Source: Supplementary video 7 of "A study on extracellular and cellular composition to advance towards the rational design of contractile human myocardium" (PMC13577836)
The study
The authors build human cardiac tissues by casting stem cell-derived cardiomyocytes and cardiac fibroblasts in a hydrogel (fibrin or GelMA) on melt-electrowritten polycaprolactone scaffolds with hexagonal pores. They test how the hydrogel and the proportion of fibroblasts affect the tissue.

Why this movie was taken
It belongs to a series of fibrin tissues made with 0, 5, 10 or 20% fibroblasts (videos 5-8), filmed at 2 weeks. This one is probably the 10% tissue; 20% is possible. Cells come from the human iPSC line ESi007-A. The scaffolds in this series have 20 printed layers, about 200 µm thick. The view is a single panel that appears to be transmitted light, with no fluorescent marker; the honeycomb is the scaffold. No electrical stimulation is mentioned for these videos. No clock or scale bar is visible; frame interval and magnification are not given.

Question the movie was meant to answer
Does a tissue of this cell composition show any activity of its own, and what, if anything, happens to the scaffold?

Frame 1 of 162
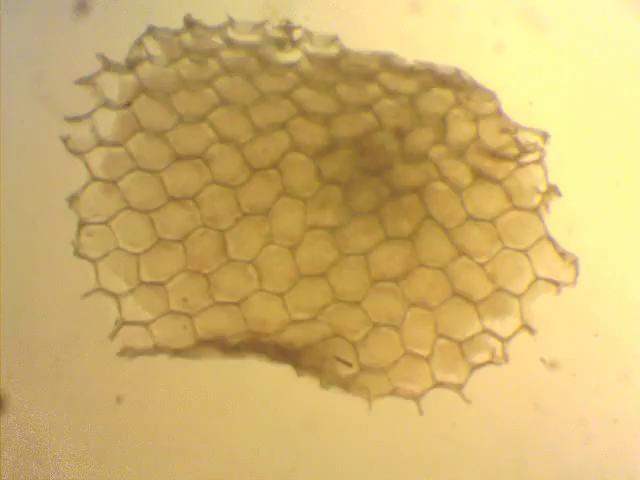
This engineered human heart tissue combines iPSC-derived cardiomyocytes, which generate force, with cardiac fibroblasts, probably about 10% of the cells, which remodel the matrix. Both were cast in fibrin within a hexagonal polycaprolactone mesh. In such tissues, spontaneously depolarising cardiomyocytes admit calcium, which releases more from internal stores and drives actomyosin shortening; gap junctions can spread the excitation so that the cells pull together. Fibroblasts meanwhile compact fibrin and lay down collagen, which helps transmit force but, in excess, can slow conduction. The movie asks whether this tissue beats without pacing, and whether its pull is strong enough to bend the scaffold.

At two weeks, tissue spans most pores as a continuous translucent sheet, while some pores along the cut margins are only partly filled, with the tissue drawn back from the fibres. The interior is densest off-centre, where pores are squeezed and irregular, and the upper and lower margins look rolled or folded. Sustained cell traction and matrix compaction have probably warped the flexible mesh, although cutting, handling or overlapping layers could contribute. One frame cannot separate this standing deformation from active contraction, so the beat phase is unknown; rhythmic, reversible displacement of the pore walls would be the evidence of beating.

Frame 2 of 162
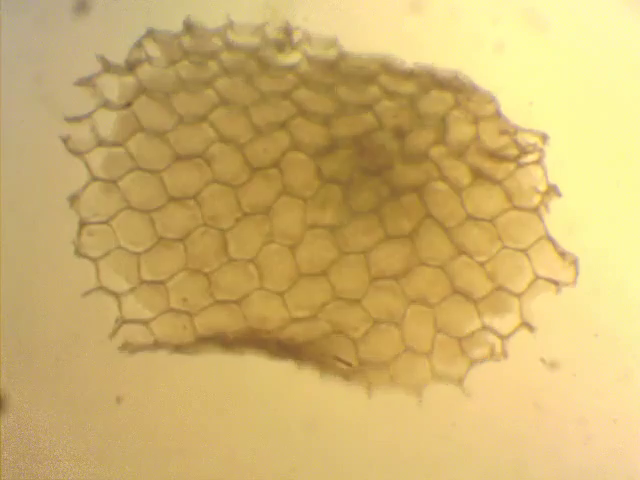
The tissue appears to have begun a contraction: between these two frames the lower free margin is drawn toward the interior, carrying its scaffold fibres with it. The cut fibre ends along the lower right margin shift most and blur, as expected of fast movement, while the pores just inside move less and the opposite margin barely moves. Both cut ends and the central pores stay almost still, so this is not a shift of the whole view.

Probably an action potential has spread through coupled cardiomyocytes, and calcium-triggered shortening is pulling through the fibrin and newly deposited matrix on the polycaprolactone walls. The free edge, with little to hold it, would yield most. The lowest pores look foreshortened, so the sheet may be curling out of plane as well as shortening. Fluid movement could also lift a loose edge; a return and regular repeats would argue for beating. The standing warp persists underneath this movement.

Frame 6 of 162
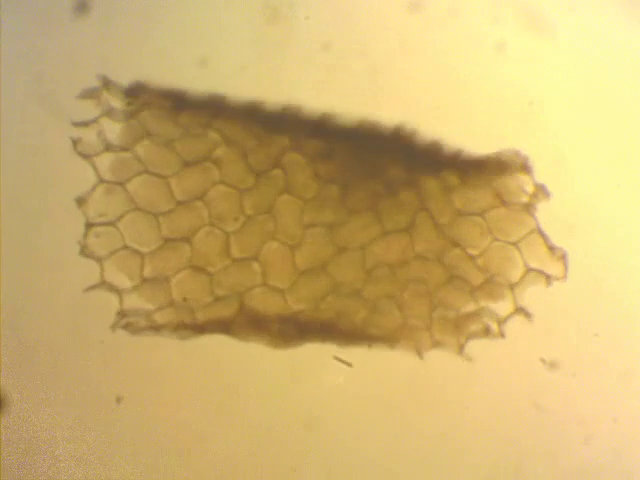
The contraction has now involved the whole construct: both long margins draw toward each other, folding the sheet like a closing trough. The upper margin, nearly still before, moves furthest. Most of the visible displacement is abrupt, then slows as the rim settles into a tight dark band. That darkness is probably tissue and mesh seen edge-on and overlapping, not added material.

Central pores keep much of their size while marginal rows are foreshortened or hidden. The mid-width falls by about a third but the long axis by only about 4%, so bending dominates over in-plane shrinkage. Coupled cardiomyocytes are probably shortening nearly together, with more pull on one face of the roughly 200 µm sheet than the other; uneven cell density or the standing warp could provide that bias. Bending the thin mesh likely costs less force than compressing its cells, and it may store elastic energy for recoil. Opposed margins converging while both cut ends also draw inward is hard to explain by fluid pushing the sheet one way, but relaxation and repetition are still unseen.

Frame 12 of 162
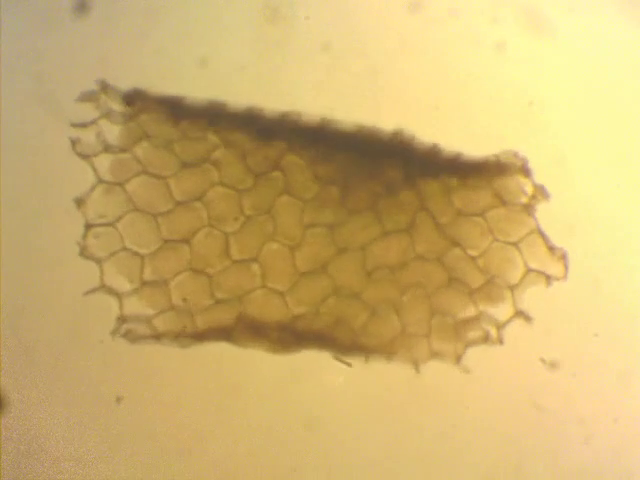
The tissue holds its contraction only briefly, then begins to relax from one side. The folded shape persists and the upper margin creeps slightly further inward. In the second half the lower margin moves outward in two small steps, most at its lower right fibre ends, and the flattened pores beside it begin to open. This is the first return movement, although it is only partial and the upper margin has yet to follow.

The hold probably reflects calcium staying high enough to keep cross-bridges cycling. Release would then follow as SERCA pumps and sodium-calcium exchange clear calcium, with the bent polycaprolactone mesh springing back. The lower margin moved first and now releases first, as expected if it was activated earlier, but it may simply be thinner or less loaded. Both margins now shift the same way, so some rocking is possible, yet the cut ends and central pores hardly move, arguing against wholesale drift.

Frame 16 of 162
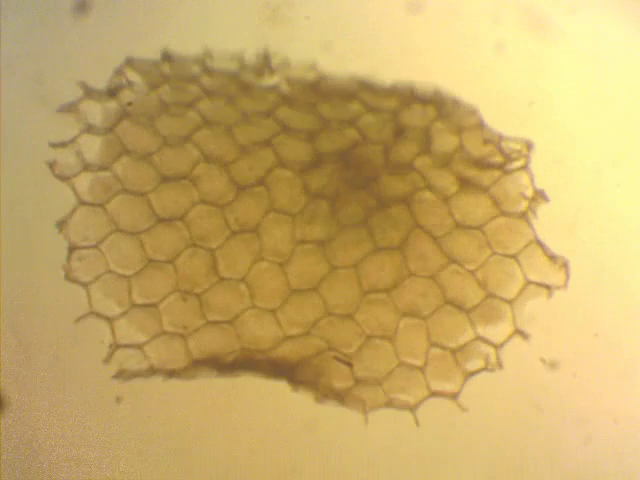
The tissue now relaxes as a whole, nearly completing one contraction-relaxation cycle. After a brief near-standstill, both long margins swing apart abruptly, and the upper one, which had folded furthest, opens most. Flattened marginal rows reappear as recognisable hexagons. Opposed margins separating shows true unfolding rather than simple rocking.

The tissue does not reopen where it started, however. The left cut end is pushed out past its starting place while the right end stays drawn in, so the sheet lies nearly half a pore nearer its lower margin and left end, turned by two to three degrees. Uneven recoil probably pushes it through the fluid or along the dish.

As calcium falls and cross-bridges detach across the coupled cardiomyocytes, elastic energy in the bent polycaprolactone and stretched matrix probably drives this recoil. The dark upper rim largely vanishes as pores emerge from it, which supports overlapping, edge-on tissue rather than added material. The off-centre dense patch and rolled left part of the lower margin persist, so they probably reflect lasting compaction or warping.

The standstill looks so exact that repeated video frames could be exaggerating the hold, making its duration weak evidence for prolonged calcium elevation. Rhythmicity still needs a second beat.

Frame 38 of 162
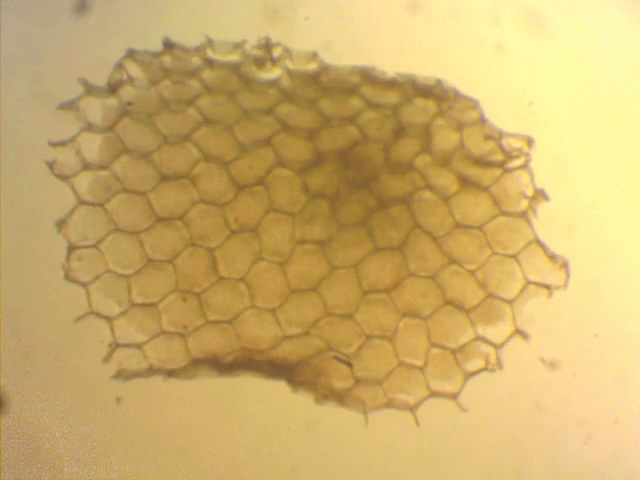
The tissue finishes relaxing early in this interval and then rests. The upper margin swings out a little further and its blurred rim resolves into open marginal pores and separate fibre ends. The lower margin had already stopped, so the upper side lags in relaxation as it did in contraction. That fits later activation there, but its larger fold would also take longer to recoil through fluid.

From then on no pore wall visibly shifts, for longer than the whole contraction lasted in frame count. This is probably diastole: cytosolic calcium is low, cross-bridges are mostly detached, and any slow pacemaker depolarisation is still below threshold, electrically silent to this view. The mesh returns close to its starting shape, though not its starting place, so the bending was largely elastic. The dense patch and rolled lower margin remain at rest, strengthening the case for lasting deformation. A second beat has not yet appeared.

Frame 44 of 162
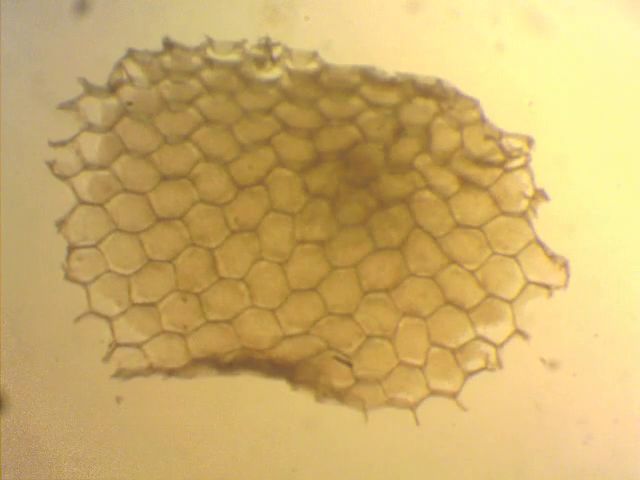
The tissue rests for most of this interval, then its lower margin just begins to draw inward. Until the last step neither long margin, the cut fibre ends nor any pore wall moves. Then the whole lower margin edges inward by a few percent of a pore width, while the upper rim, the cut ends and the central pores stay still. The first beat also showed itself at this margin first, so a pacemaker-like group has probably just reached threshold again, and this is the earliest visible shortening of a second contraction. The step is tiny, and a loose, compliant edge would show weak shortening before stiffer regions do, so it does not locate the pacemaker.

The rest before it was uniform. No single pore or patch twitched alone, not even beside the dense region. This fits cardiomyocytes coupled well enough to fire together, rather than separate clusters each following its own pacemaker, although twitches too weak to move the mesh would be missed at this magnification. The margins did not creep outward either, so elastic recoil had finished, and the remaining warp is probably held by compacted matrix and steady fibroblast tension rather than by leftover contraction.

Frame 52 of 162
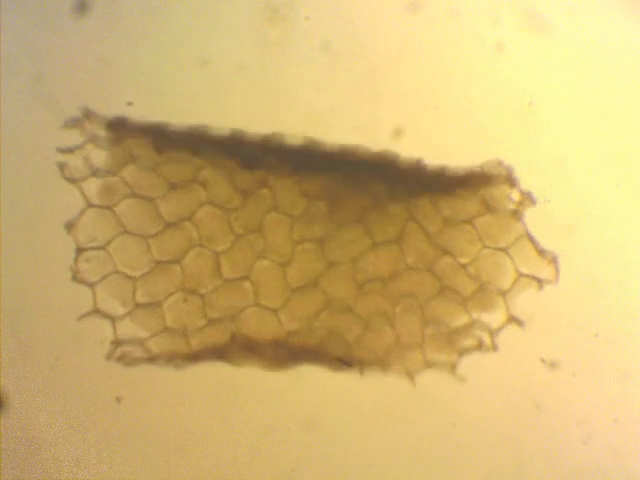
The tissue carries its second contraction through and repeats the same fold, so it contracts repeatedly with no visible prod or pacing. The lower margin, which had just begun to edge inward, now moves furthest at first; the upper one then blurs and sweeps over into a dark, edge-on band that tightens further by the end. Marginal pores flatten, central ones keep much of their size and the ends draw in only slightly, so bending again dominates. As the upper band tightens, the lower margin already edges outward again, the order of release seen in the first beat.

Probably a pacemaker-like group of cardiomyocytes reached threshold and excited the coupled sheet. The repeated shape suggests that mesh geometry and uneven tissue, rather than chance fluid movement, set how it folds. The lower side has led both beats, so its lead looks like a stable property; it may be activated earlier, or its loose edge may simply yield first. The apparent mid-fold pause is probably repeated video frames. Onsets lie roughly 42 frames apart, but one interval cannot establish regular rhythm.

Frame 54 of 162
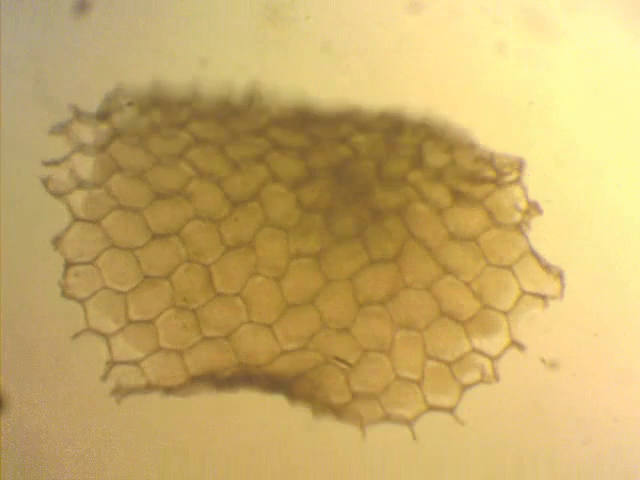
The tissue relaxes from its second contraction. After an unchanged moment, both long margins swing apart in one step, and the dark upper band spreads back into recognisable rows of pores, with the off-centre dense patch among them. Lower-central pores regain rounder outlines, and the cut ends move outward. The left end is again pushed past its last resting place while the right falls short of its own, so this recoil too carries the sheet, by about a third of a pore, toward its lower margin and left end.

Probably calcium is being cleared and cross-bridges are releasing across the coupled cardiomyocytes, letting the bent polycaprolactone and stretched matrix recoil. The lower margin looks open, while the upper rim is still blurred and its outer pores foreshortened. This repeats the lag of the first beat, favouring a lasting mechanical difference between the sides, such as the deeper upper fold having further to unroll, although unequal relaxation remains possible.

Onset to largely open takes about 10 frames here against about 14 in the first beat, and the opening is one jump, so video frames are probably missing and neither duration nor speed can be trusted.

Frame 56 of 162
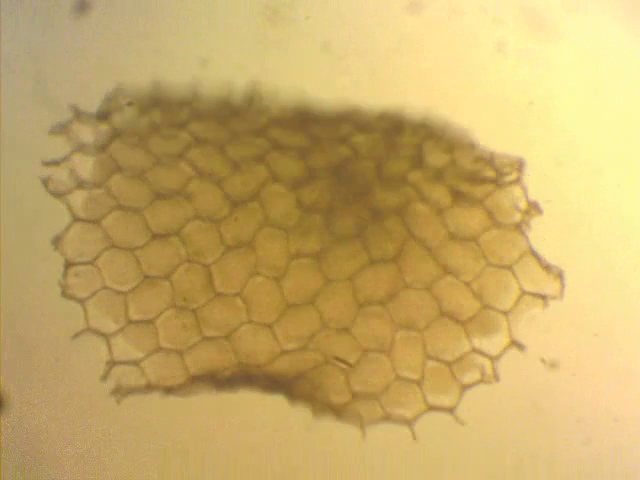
The tissue shows no further relaxation here: the upper margin remains partly folded with its outer pores foreshortened, the lower margin stays nearly open, and no pore wall or cut end moves beyond flicker.

This is unlikely to be a true plateau in which cardiomyocytes hold residual tension. Elastic recoil of polycaprolactone and matrix should slow gradually rather than stop dead partway, and the upper rim keeps exactly the same blur, which suggests that repeated video frames are showing one instant of relaxation. A rim raised out of focus and briefly held by slowly relaxing cells would also look blurred, so a real pause cannot be excluded. In the first beat this rim went on to open into separate pores and fibre ends; if it does so again, the remaining fold belongs to unfinished relaxation rather than a new resting shape.

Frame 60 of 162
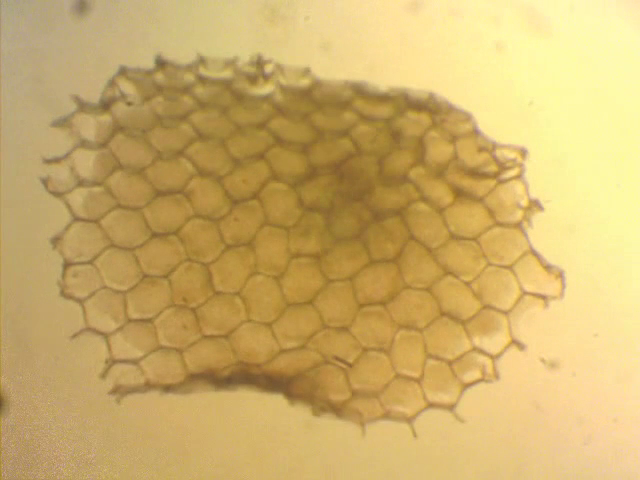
The tissue nearly completes its second relaxation: the upper margin swings outward in one large step, then barely creeps further, and its blurred rim resolves into open pores and separate fibre ends. The first beat ended the same way, so the remaining fold was unfinished relaxation, as I suspected. The still stretch followed by a jump also favours repeated video frames over cells holding residual tension.

With the lower margin and cut ends almost still, this last movement is mainly the upper side unbending. Cytosolic calcium is probably near its resting level and most cross-bridges detached, leaving polycaprolactone and stretched matrix to finish the recoil against fluid drag; the small final steps fit such a slowing return.

The rows beneath the upper rim reopen but stay somewhat flattened, and the dense patch and rolled lower margin persist. After two beats the mesh therefore returns to nearly the same warped resting shape, with no obvious added deformation, although it again lies nearer its lower margin than before.

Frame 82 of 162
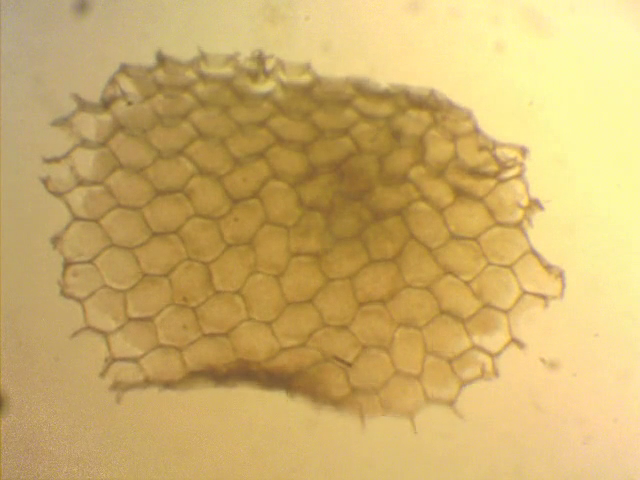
The tissue rests, then appears to begin a third contraction. Early on, the upper margin creeps slightly further outward, the last of the second relaxation. No pore wall then visibly shifts until the very end, when the lower margin blurs and moves inward and the pores above it begin to flatten, while the upper rim stays sharp and nearly still.

A pacemaker-like group has probably reached threshold again, starting calcium-triggered shortening. The lower side leads, as in both earlier beats. Activation may start near this margin each time, but a more compliant free edge would also show shortening first, so the movement alone cannot place the pacemaker.

This onset follows the second by roughly 38 frames, compared with about 42 for the previous interval. The pacemaker may fire irregularly, but the second contraction seemed to lose a few video frames, which alone could account for the difference.

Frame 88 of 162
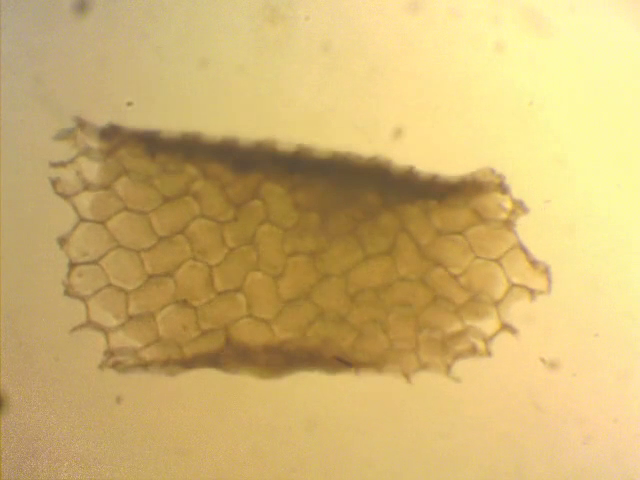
The third contraction now spreads to the whole tissue and reaches the same trough-like fold as before, so each spontaneous activation recruits most of the coupled cardiomyocytes rather than a local patch. The upper margin first blurs with little inward travel, then sweeps across into a dark edge-on band that tightens slightly more. The lower margin, already moving, folds further and flattens its pores. The mid-width again falls by about a third, while the cut ends draw in only a little, the right one more than the left.

Calcium-triggered shortening is probably again bending the polycaprolactone mesh where one face pulls harder than the other. If the upper rim first lifts out of plane, it would look delayed from above even when its cells fire with the rest, so the lower margin's lead is weak evidence for where activation starts. Motion blur could add to that effect. Paired identical frames make the speed unreliable, but the repeated endpoint suggests consistent recruitment and no obvious weakening.

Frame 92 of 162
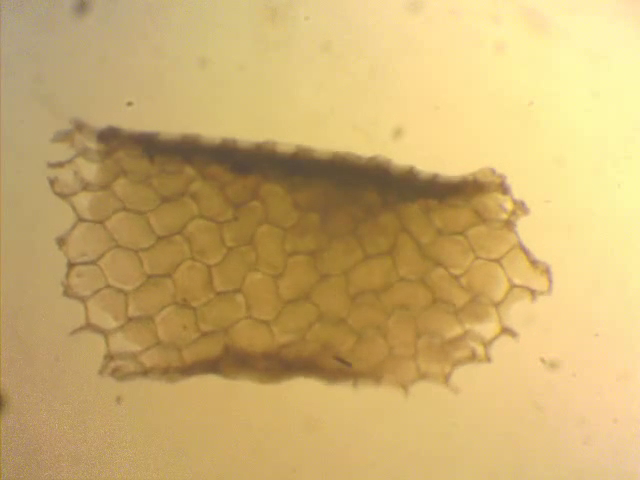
The third contraction begins to release from the lower side while the upper side stays folded. The upper band even tightens slightly as the lower margin moves outward in two small steps, carrying its lower right fibre ends furthest, and the pores beside it regain height.

Calcium is probably falling and cross-bridges are detaching, so the bent polycaprolactone can begin to spring back. The first beat released in the same order, after a similar number of frames from onset, which points to a repeatable cause. The lower side may activate and recover earlier. Alternatively, its shallower fold may be easier to unroll, while the deeper upper one still resists. As both explanations predict this order, the lag alone cannot map electrical activation.

The central pores and cut ends hardly move, so this is local unbending rather than drift.

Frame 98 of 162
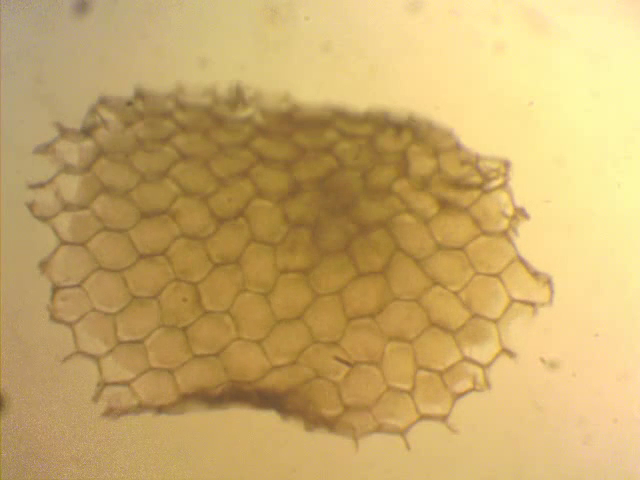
The tissue now relaxes across its whole width, nearly completing a third beat. The lower margin releases further first, while the dark upper band only loosens; then the upper side swings outward and its flattened rows reopen. Lower side first, upper side after is the order seen in the earlier relaxations, so the lag is a stable property of this construct, though still not a map of electrical recovery.

Falling calcium and detaching cross-bridges probably let the bent polycaprolactone and stretched matrix recoil. The sheet regains a third or more of its mid-width but only a few percent of its length, which supports unbending as the main movement. Nearly all the lengthening is at the left cut end, pushed well past its last resting place; the right end hardly moves, perhaps because it rests against or adheres to the dish. Even the central pores are carried along, so the whole sheet jumps nearly half a pore toward its lower margin and left end, as in earlier relaxations. A contraction that draws both ends in, followed by a recoil that pushes out mainly one, would walk the tissue in this way.

The dense patch and rolled lower margin reappear unchanged, so three beats have left no obvious new deformation. The outermost upper pores remain foreshortened.

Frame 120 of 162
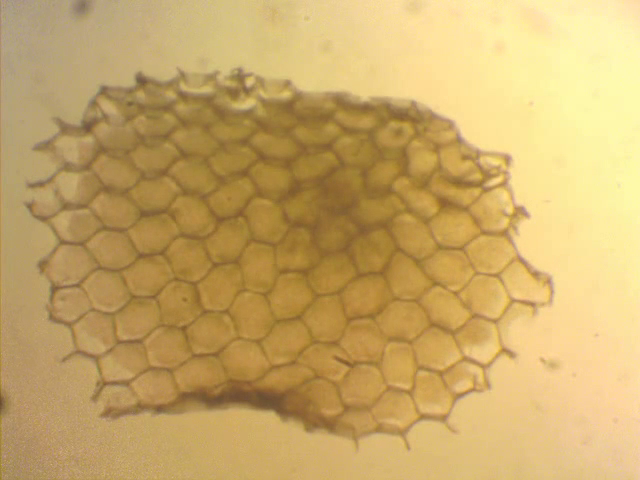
The tissue finishes its third relaxation within the first few frames, then rests. Only the upper side has far to go: its rim swings outward and its blur resolves into separate fibre ends and open, still flattened marginal pores, while the lower margin and cut ends hardly move. All three beats have now ended this way, with the mesh returning close to the same warped shape, so the bending appears largely elastic over these beats.

The rest that follows is uniform, with no pore wall or patch twitching alone and no drift of the sheet, so its change of place belongs to the beats and not to the pauses. Calcium is probably low and most cross-bridges detached, while any pacemaker cells drift toward threshold without producing movement.

About 38 frames have passed since the third onset without a fourth, as long as the previous interval but shorter than the first, near 42. The tissue may therefore beat slowly with a variable interval, though repeated or missing video frames still limit that reading.

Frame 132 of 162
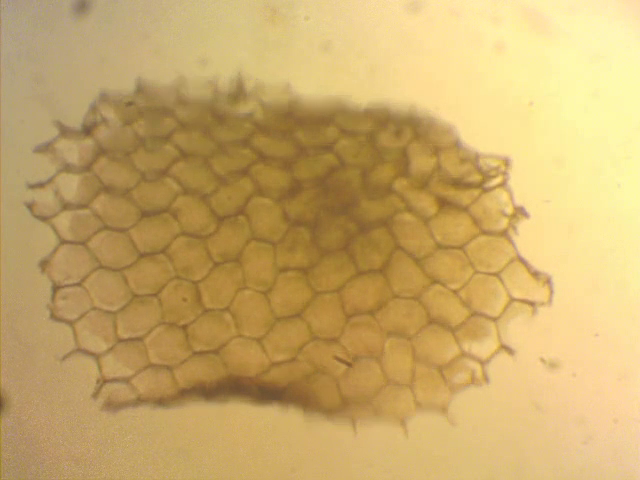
The tissue stays at rest for most of this interval, then fires a fourth time, again without visible pacing. The lower margin moves first: all along its length it edges inward by a few percent of a pore while the upper rim and the central pores remain still. In the final step both long margins blur and move inward. The lower right fibre ends are drawn toward the interior and the pores beside them flatten, while the cut ends and central pores barely move.

A pacemaker-like group has probably reached threshold and excited the coupled cardiomyocytes, whose shortening begins to bend the loosely held rims. The lower side has now led all four beats. That consistency fits a fixed starting site near this margin, but equally a fixed mechanical difference, with a looser edge yielding before the rest.

This onset follows the third by about 48 frames, after gaps of roughly 42 and 38. Spontaneous activity is therefore recurrent but apparently irregular, although repeated or missing frames could distort these intervals, most of all the gap after the shortened second contraction.

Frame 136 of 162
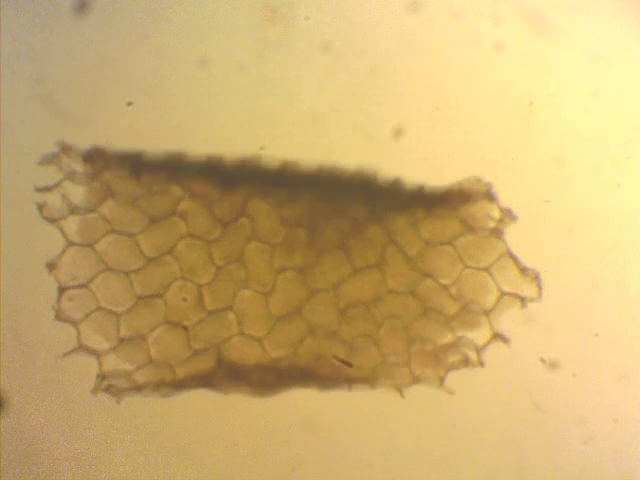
The tissue carries its fourth contraction through to the same trough-like fold, so the coupled cardiomyocytes are again recruited across the whole sheet. The upper rim first lifts into blur with modest inward travel, then sweeps over into a dark edge-on band that hides the marginal rows and reaches the dense patch. The lower margin draws in less, flattening the pores beside it. The mid-width drops by about a third but the length by only a few percent, so bending of the polycaprolactone mesh still dominates.

This beat followed the longest rest so far, yet its fold looks no deeper than the earlier ones, each of which also took away about a third of the mid-width. Calcium stores and channels had probably already recovered within the shorter intervals, giving similar force each time. Alternatively, mesh stiffness and the folded geometry may cap the movement, masking differences in force. Unequal intervals with a repeatable fold suggest that any irregularity lies in pacemaker timing rather than in recruitment, although repeated identical frames still make timing and speed unreliable.

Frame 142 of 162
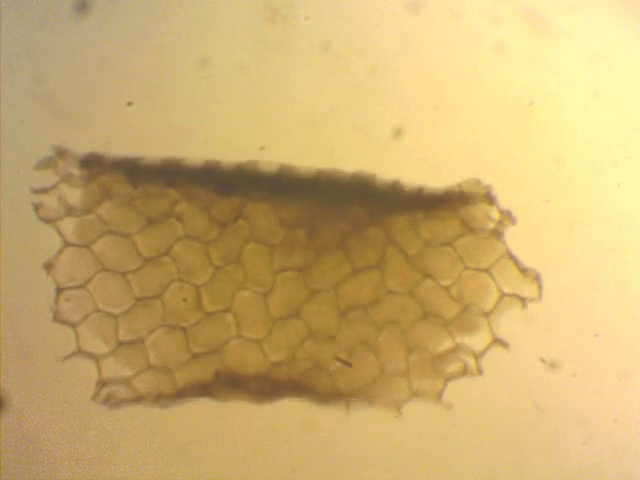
The fourth contraction holds, then starts to release from the lower side. The fold barely changes at first, apart from the upper band creeping slightly further inward. The lower margin then moves outward in two similar steps, carrying its lower right fibre ends with it; the pores beside it regain height and its dark fold shrinks toward the rolled left part that persists at rest. The left cut end edges outward, while the central pores stay nearly fixed.

Calcium is probably falling and cross-bridges detaching, letting the bent polycaprolactone begin to recoil where the fold is shallow. The still-folded upper side again lags.

Release follows onset by about 10 frames, similar to the first and third beats, although rest intervals have varied. That suggests the cells' calcium transient and contraction are more uniform than the pacemaker's timing, but repeated or missing frames could distort both.

